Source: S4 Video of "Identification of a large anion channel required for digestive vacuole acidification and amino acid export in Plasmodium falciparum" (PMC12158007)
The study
The authors isolate the digestive vacuole (DV), the acidic organelle where the malaria parasite Plasmodium falciparum digests haemoglobin, and study transport across its membrane by patch-clamp on single DVs. Haem released by digestion is stored in the DV as hemozoin crystals.

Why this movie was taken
It is part of checking the state of harvested DVs. Hemozoin movement was used as an indirect sign of metabolic activity; other videos show infected cells and fresh DVs. Here an isolated DV was filmed about 1 h after isolation; the methods describe room temperature incubation. The line is probably Dd2attB/CRT-GFP (not named in this caption), in which the DV membrane protein PfCRT carries GFP. Green: PfCRT-GFP, marking the DV membrane; grey: transmitted light. Hemozoin has no fluorescent label. Single panel, probably confocal. The printed clock runs from 0 to about 60 s over 61 frames, about 1 s apart (the methods state 30 frames per second for recording). Scale bar 2 µm. The small dark objects around the DV are not identified.

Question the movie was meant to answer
How much, if at all, do the contents of an isolated DV move at this time after harvest?

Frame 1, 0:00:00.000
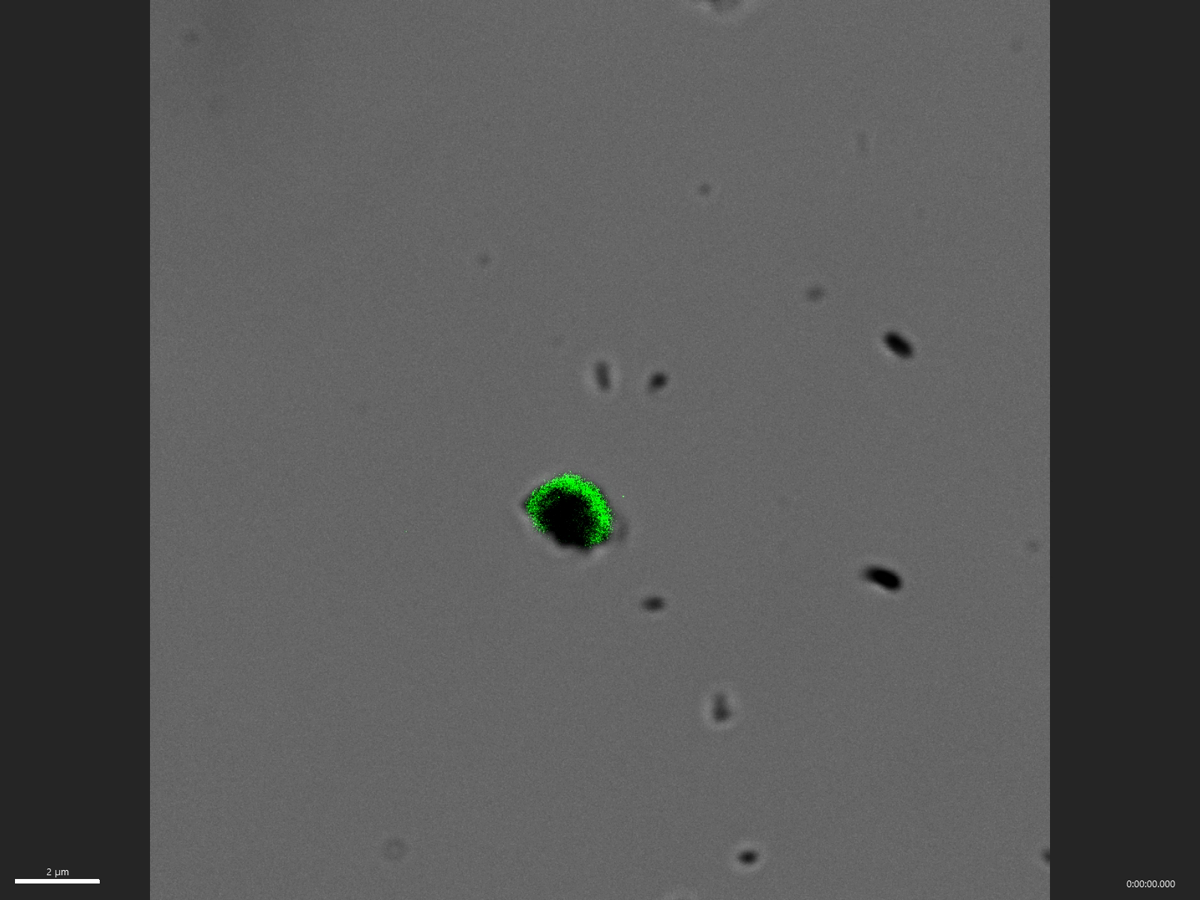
The organelle here is the parasite's digestive vacuole, freed from both the parasite and the red cell. In the living parasite, proteases in this acidic compartment break down haemoglobin, V-type proton pumps keep the lumen near pH 5, and the toxic haem released crystallises into inert hemozoin. PfCRT, in the bounding membrane, is known from other work to carry peptides out (PMC7413254), and in Dd2-type mutant form chloroquine too.

Inside an intact parasite the crystals typically tumble vigorously. That motion is lost when the parasite dies, so it serves as an indirect sign of activity, although its driving force is not settled. Isolation removes the cytosolic supply of ATP and the delivery of haemoglobin, and the movie asks how much motion remains after about an hour.

At this moment the vacuole, roughly 2 µm across, still carries PfCRT-GFP in a broad arc around about three quarters of its edge, so membrane remains attached to the crystal mass. The light-blocking mass fills the whole vacuole, lying under the PfCRT band as well as in the middle, with no clear lumen between crystals and membrane. The gap in the arc could be a membrane break, or hemozoin absorbing or quenching the GFP, or membrane out of focus; an arc alone cannot prove a sealed vacuole. Whether the crystals move cannot be judged from one frame.

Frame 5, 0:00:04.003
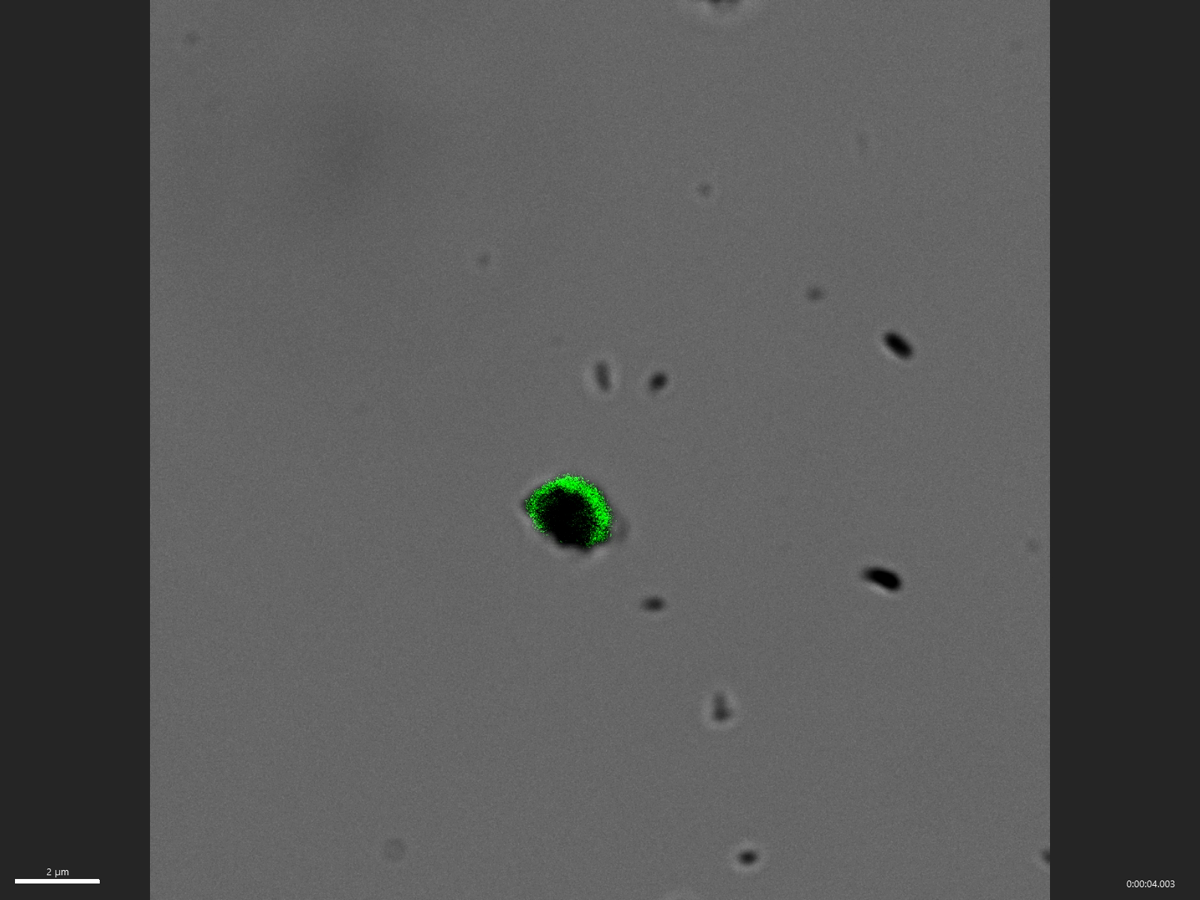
The hemozoin shows no tumbling over these four seconds: the crystal-filled vacuole keeps its outline in every frame, to within a few hundredths of a micrometre. Sampling about once per second would not hide vigorous tumbling that reaches the edge, since the edge would be caught in a new shape each time; the study's fresh isolated vacuole does show such changes from frame to frame. Movement inside the mass could be missed, because it blocks so much light that it is uniformly black and no single crystal is resolved.

The vacuole itself neither drifts nor turns, and the small dark bodies around it also stay put, so all have probably settled on or stuck to the glass. A blurred, out-of-focus shadow does drift through the field, so something above remains mobile. Stillness fits a vacuole that has lost whatever drives crystal motion, but crystals jammed or stuck together would look the same. The PfCRT arc and its gap keep their extent while the GFP dims by roughly a tenth, probably from bleaching; this does not settle the gap's cause.

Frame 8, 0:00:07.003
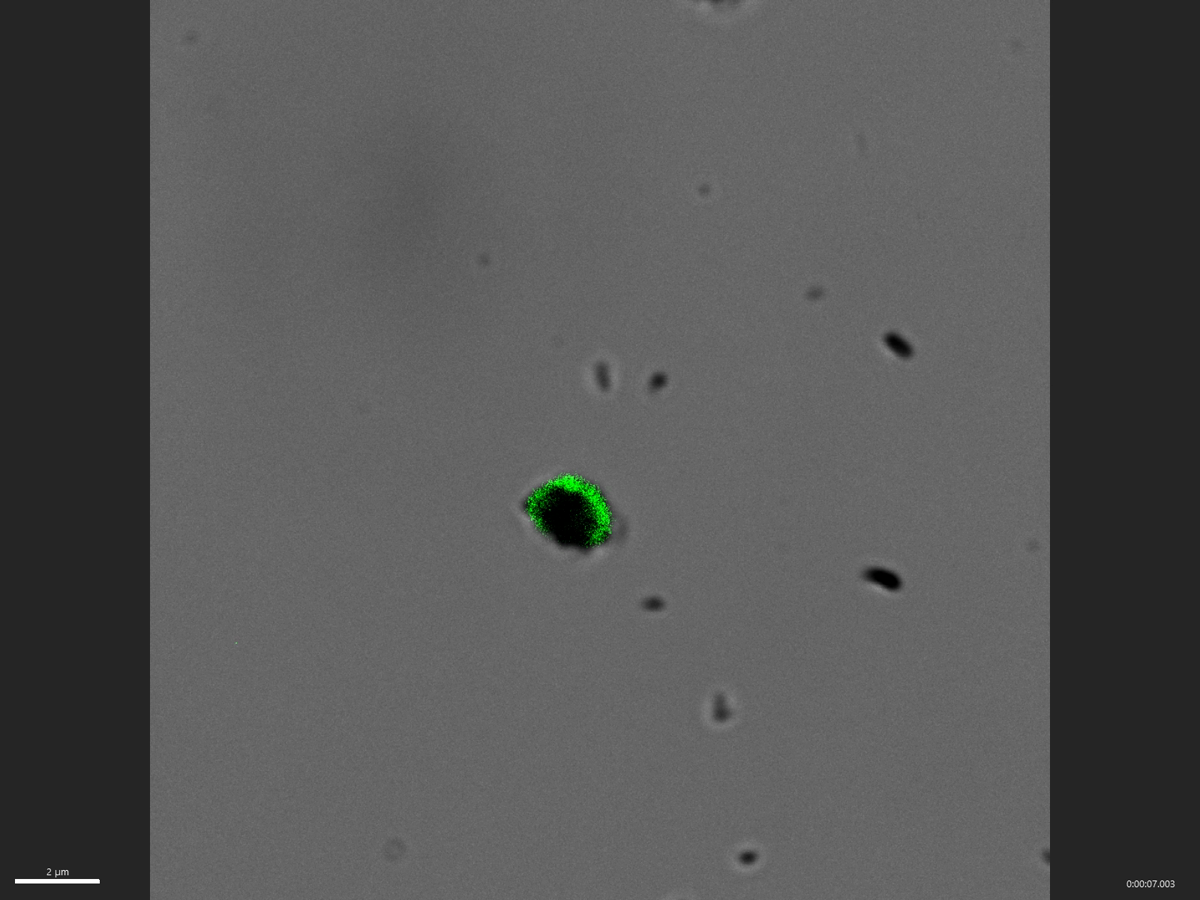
The hemozoin stays locked in place for a further three seconds: the clump keeps its outline, and the PfCRT-GFP arc and its gap change only by pixel noise, with no sign of the membrane spreading, collapsing or releasing crystals.

This stillness probably reflects more than a lack of metabolic drive. Hemozoin crystals are typically a few hundred nanometres long, and particles that size, if free in watery fluid, should diffuse by a large fraction of the vacuole's width each second from heat alone, with no ATP needed. Crystals that keep their arrangement are therefore probably packed together, stuck to each other or the membrane, or held in a very viscous lumen. Such confinement could follow from shrinkage or a change in the lumen after isolation, but the frames cannot tell these apart. Lost motion thus remains only an indirect clue to lost activity, and says nothing directly about the proton pumps or PfCRT.

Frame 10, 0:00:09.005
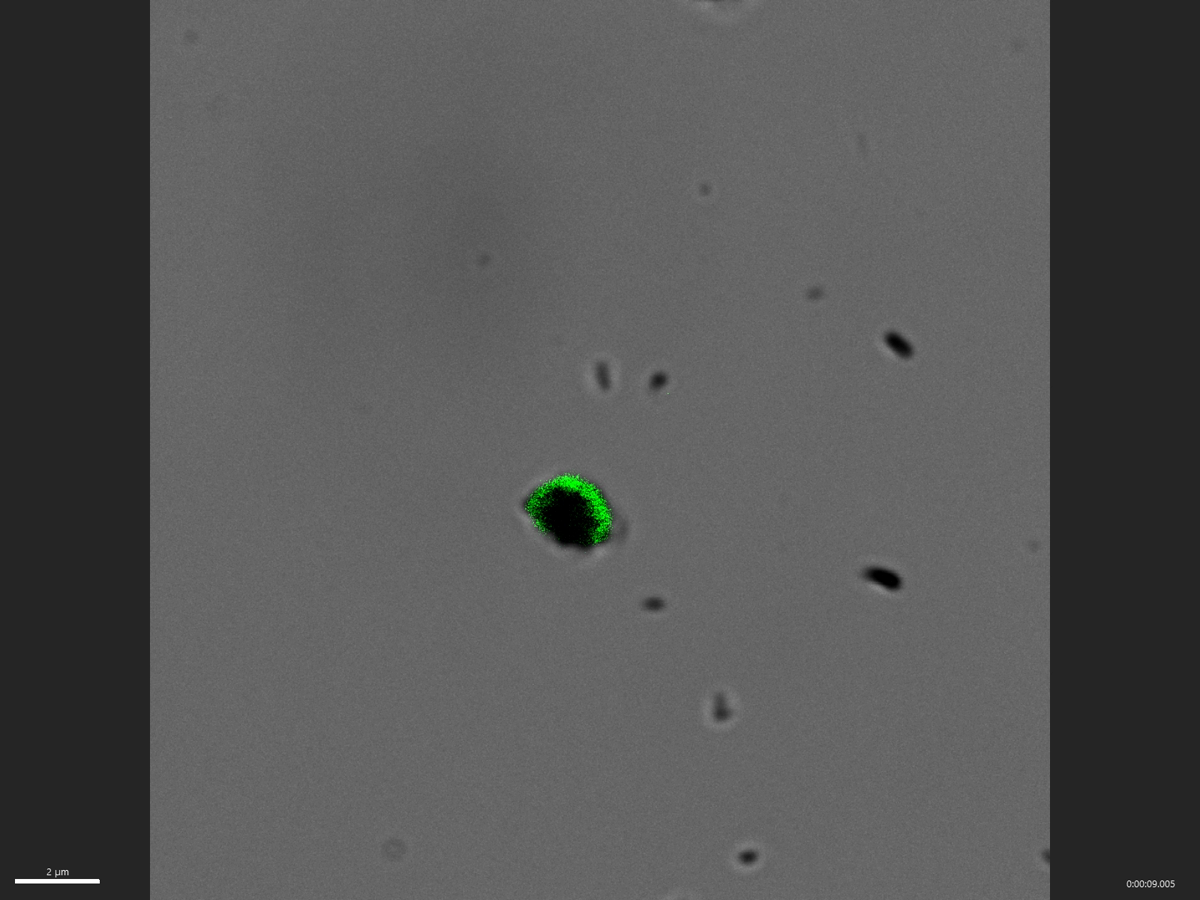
The vacuole did not visibly change over these two seconds: the hemozoin mass keeps its outline, and PfCRT-GFP still covers the same part of the edge. The out-of-focus shadow keeps drifting and spreading while the vacuole and its small neighbours hold their places, which supports the earlier view that they are held on the glass.

PfCRT-GFP has lost about 15% of its starting brightness, but its unchanged place shows that the labelled protein persists on the vacuole; bleaching is the likeliest cause. The label probably says little about the lumen. Both ends of PfCRT are known from other work to face the parasite cytosol (PMC7413254), so a GFP fused to one end would now sit in the bath, away from the acid. It could therefore keep shining whether the proton pumps are holding the lumen near pH 5 or the gradient has collapsed. Neither the still crystals nor the persisting label can tell us whether this vacuole is still acidified.

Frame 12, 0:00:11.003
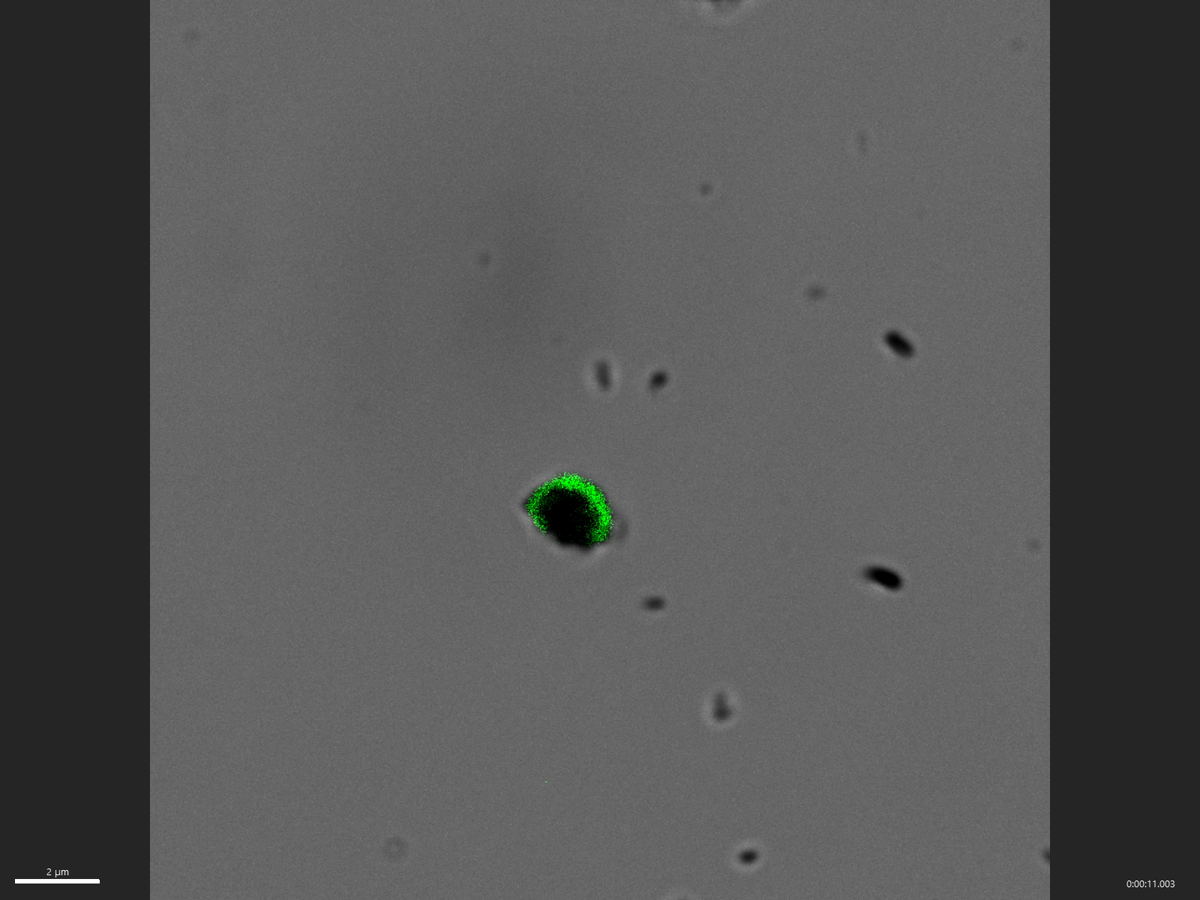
The hemozoin stays immobile for another two seconds: the mass keeps its outline and its place against PfCRT-GFP, so there is still no sign of tumbling. At the vacuole's flank a faint body without detectable PfCRT-GFP looks rounder than before, but it has not moved outward by a measurable amount. It could be attached debris or a bleb of membrane poor in PfCRT; a slight change of focus would be enough to alter its look, and it says nothing about motion inside the vacuole.

The PfCRT-GFP band is about 0.3 µm thick at half brightness. A single membrane is far thinner, but optical blur, together with the membrane curving away from the focal plane, would usually give a band of about this thickness. Folded or slack membrane is therefore possible but not needed to explain it, and the band gives no evidence that the vacuole has lost volume.

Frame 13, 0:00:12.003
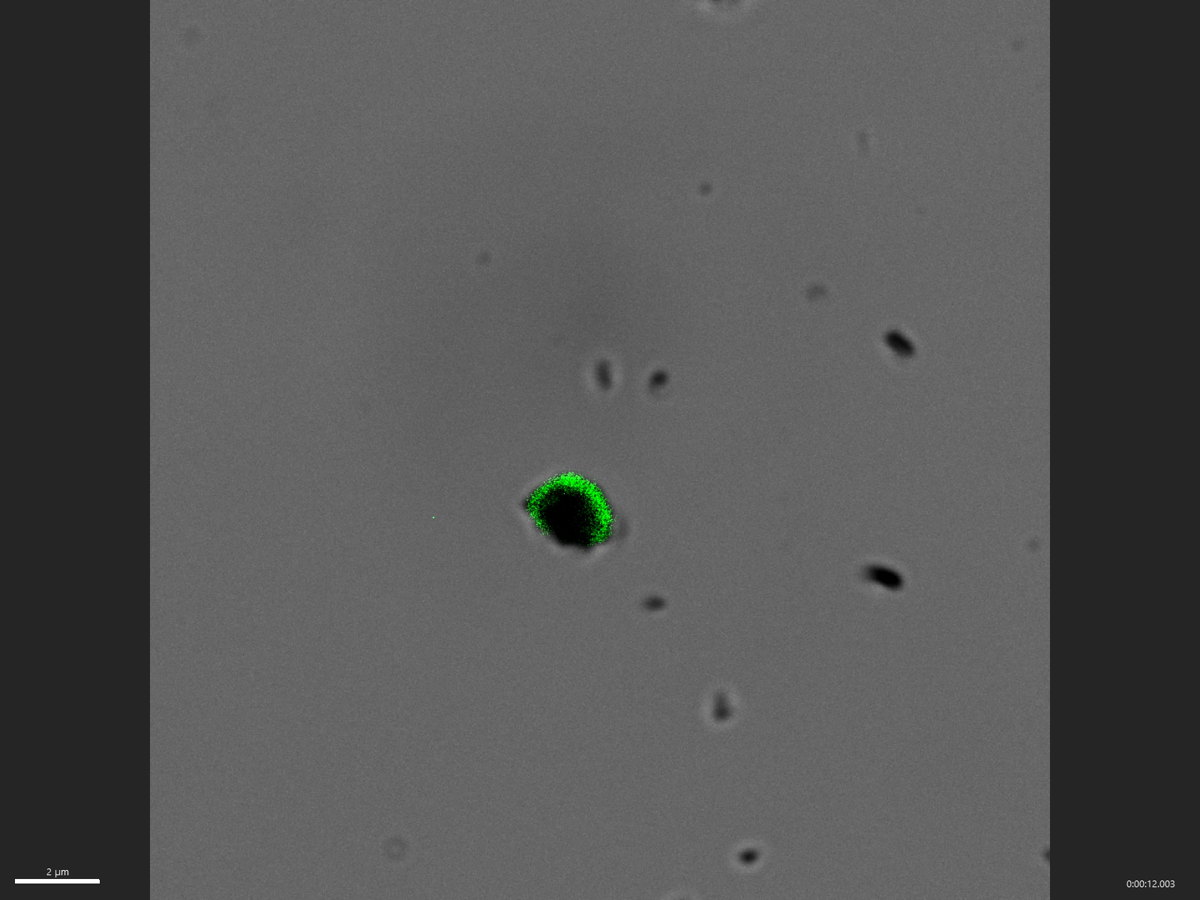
The vacuole did not visibly change over this second: the hemozoin mass keeps its outline, PfCRT-GFP covers the same part of the edge, and the single bright pixel away from the vacuole is detector noise, not released membrane. The faint body at the flank stays where it was and looks slightly less distinct, with no outward movement. That gives no support to a growing bleb and makes focus, or slight wobbling of attached material, the likelier reason for its changing look.

The large crystal mass records past haemoglobin digestion rather than present activity. Hemozoin is very stable at the pH of either the lumen or the bath, so the mass should persist even if digestion stopped when the vacuole was isolated. Only its motion could hint at current activity, and at this sampling none is seen.

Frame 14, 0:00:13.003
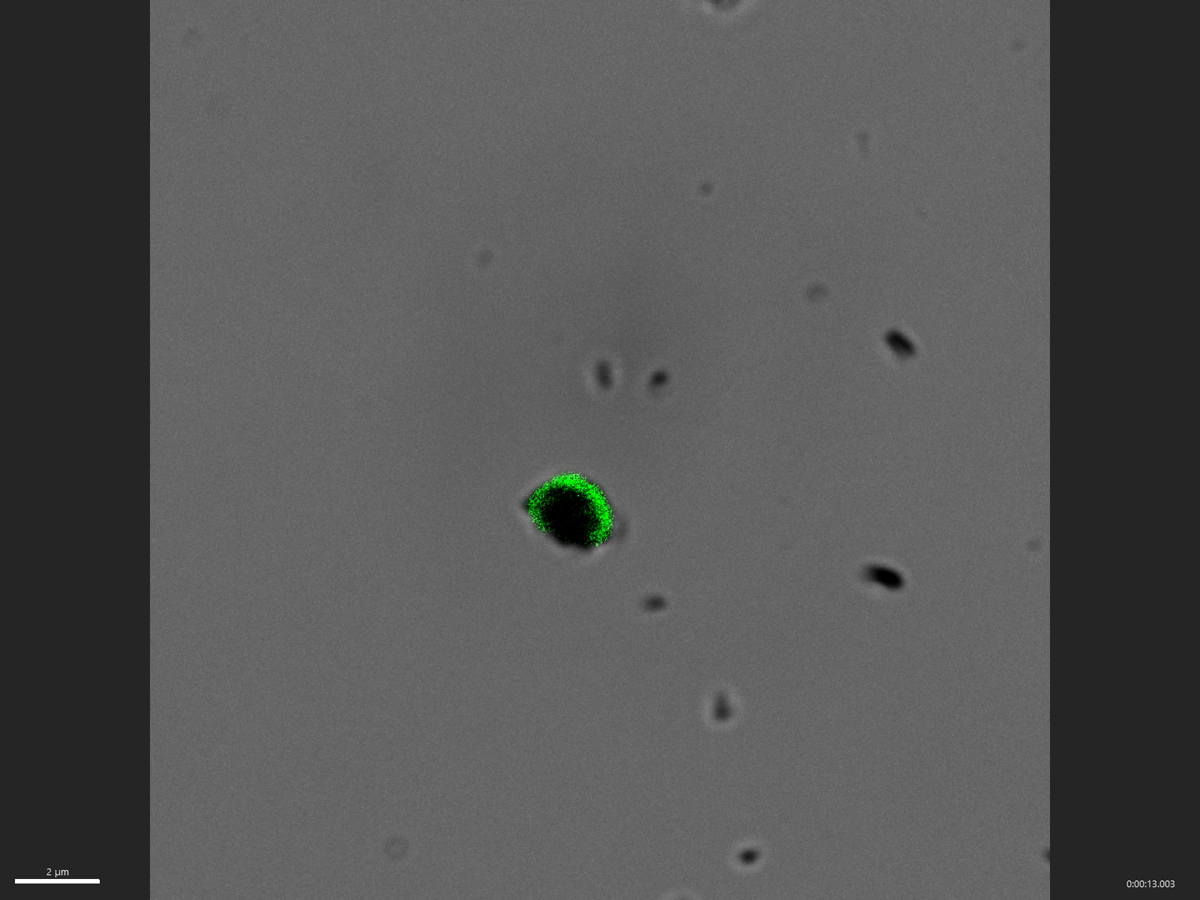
The vacuole did not visibly change over this second: the hemozoin clump keeps its outline, and the faint body at the flank shows no outward step. This again gives no support to a growing bleb. Only the diffuse out-of-focus shadow shifts, so the stillness belongs to the vacuole and its settled neighbours rather than to a frozen recording.

Sparse, changing specks of PfCRT-GFP signal lie over the dark crystals, while the surrounding bath has almost none. They are too few to trace any movement of the protein, but their concentration over the clump suggests that a little GFP light does come from there. It could come from membrane above or below the crystals, dimmed by hemozoin absorption or poor focus, or be blur spilling in from the bright rim. The first possibility would mean that the membrane covers more of the crystal mass than the arc shows, but it does not establish that the vacuole is sealed.

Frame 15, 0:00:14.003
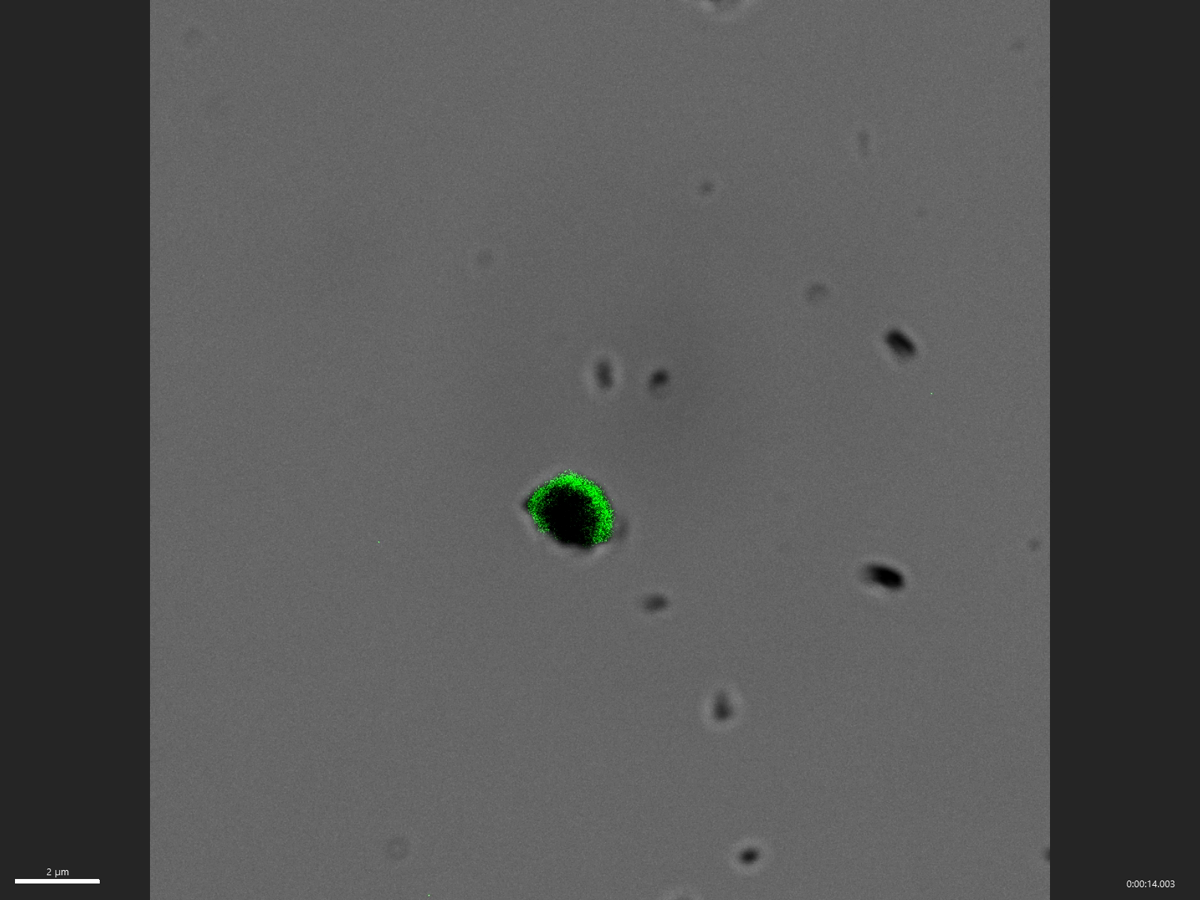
The vacuole shows no resolvable change over this second: the hemozoin clump has not rearranged, and the rim's outermost PfCRT-GFP pixels differ by less than 0.1 µm, within the noise of so grainy a signal. The faint body at the flank also holds its place. Sparse PfCRT-GFP specks again lie over the crystals, now in different positions, as expected of a weak signal sampled a few photons at a time rather than of moving protein patches.

The small dark rods nearby keep both position and orientation and have no detectable PfCRT-GFP. At somewhat under 1 µm long, blur included, they could be loose hemozoin from ruptured vacuoles, though this is a guess. Particles this small would visibly jiggle if free, so surface adhesion alone can keep them still without any membrane around them. Adhesion to glass or to each other could likewise contribute to the stillness of the vacuole's crystals.

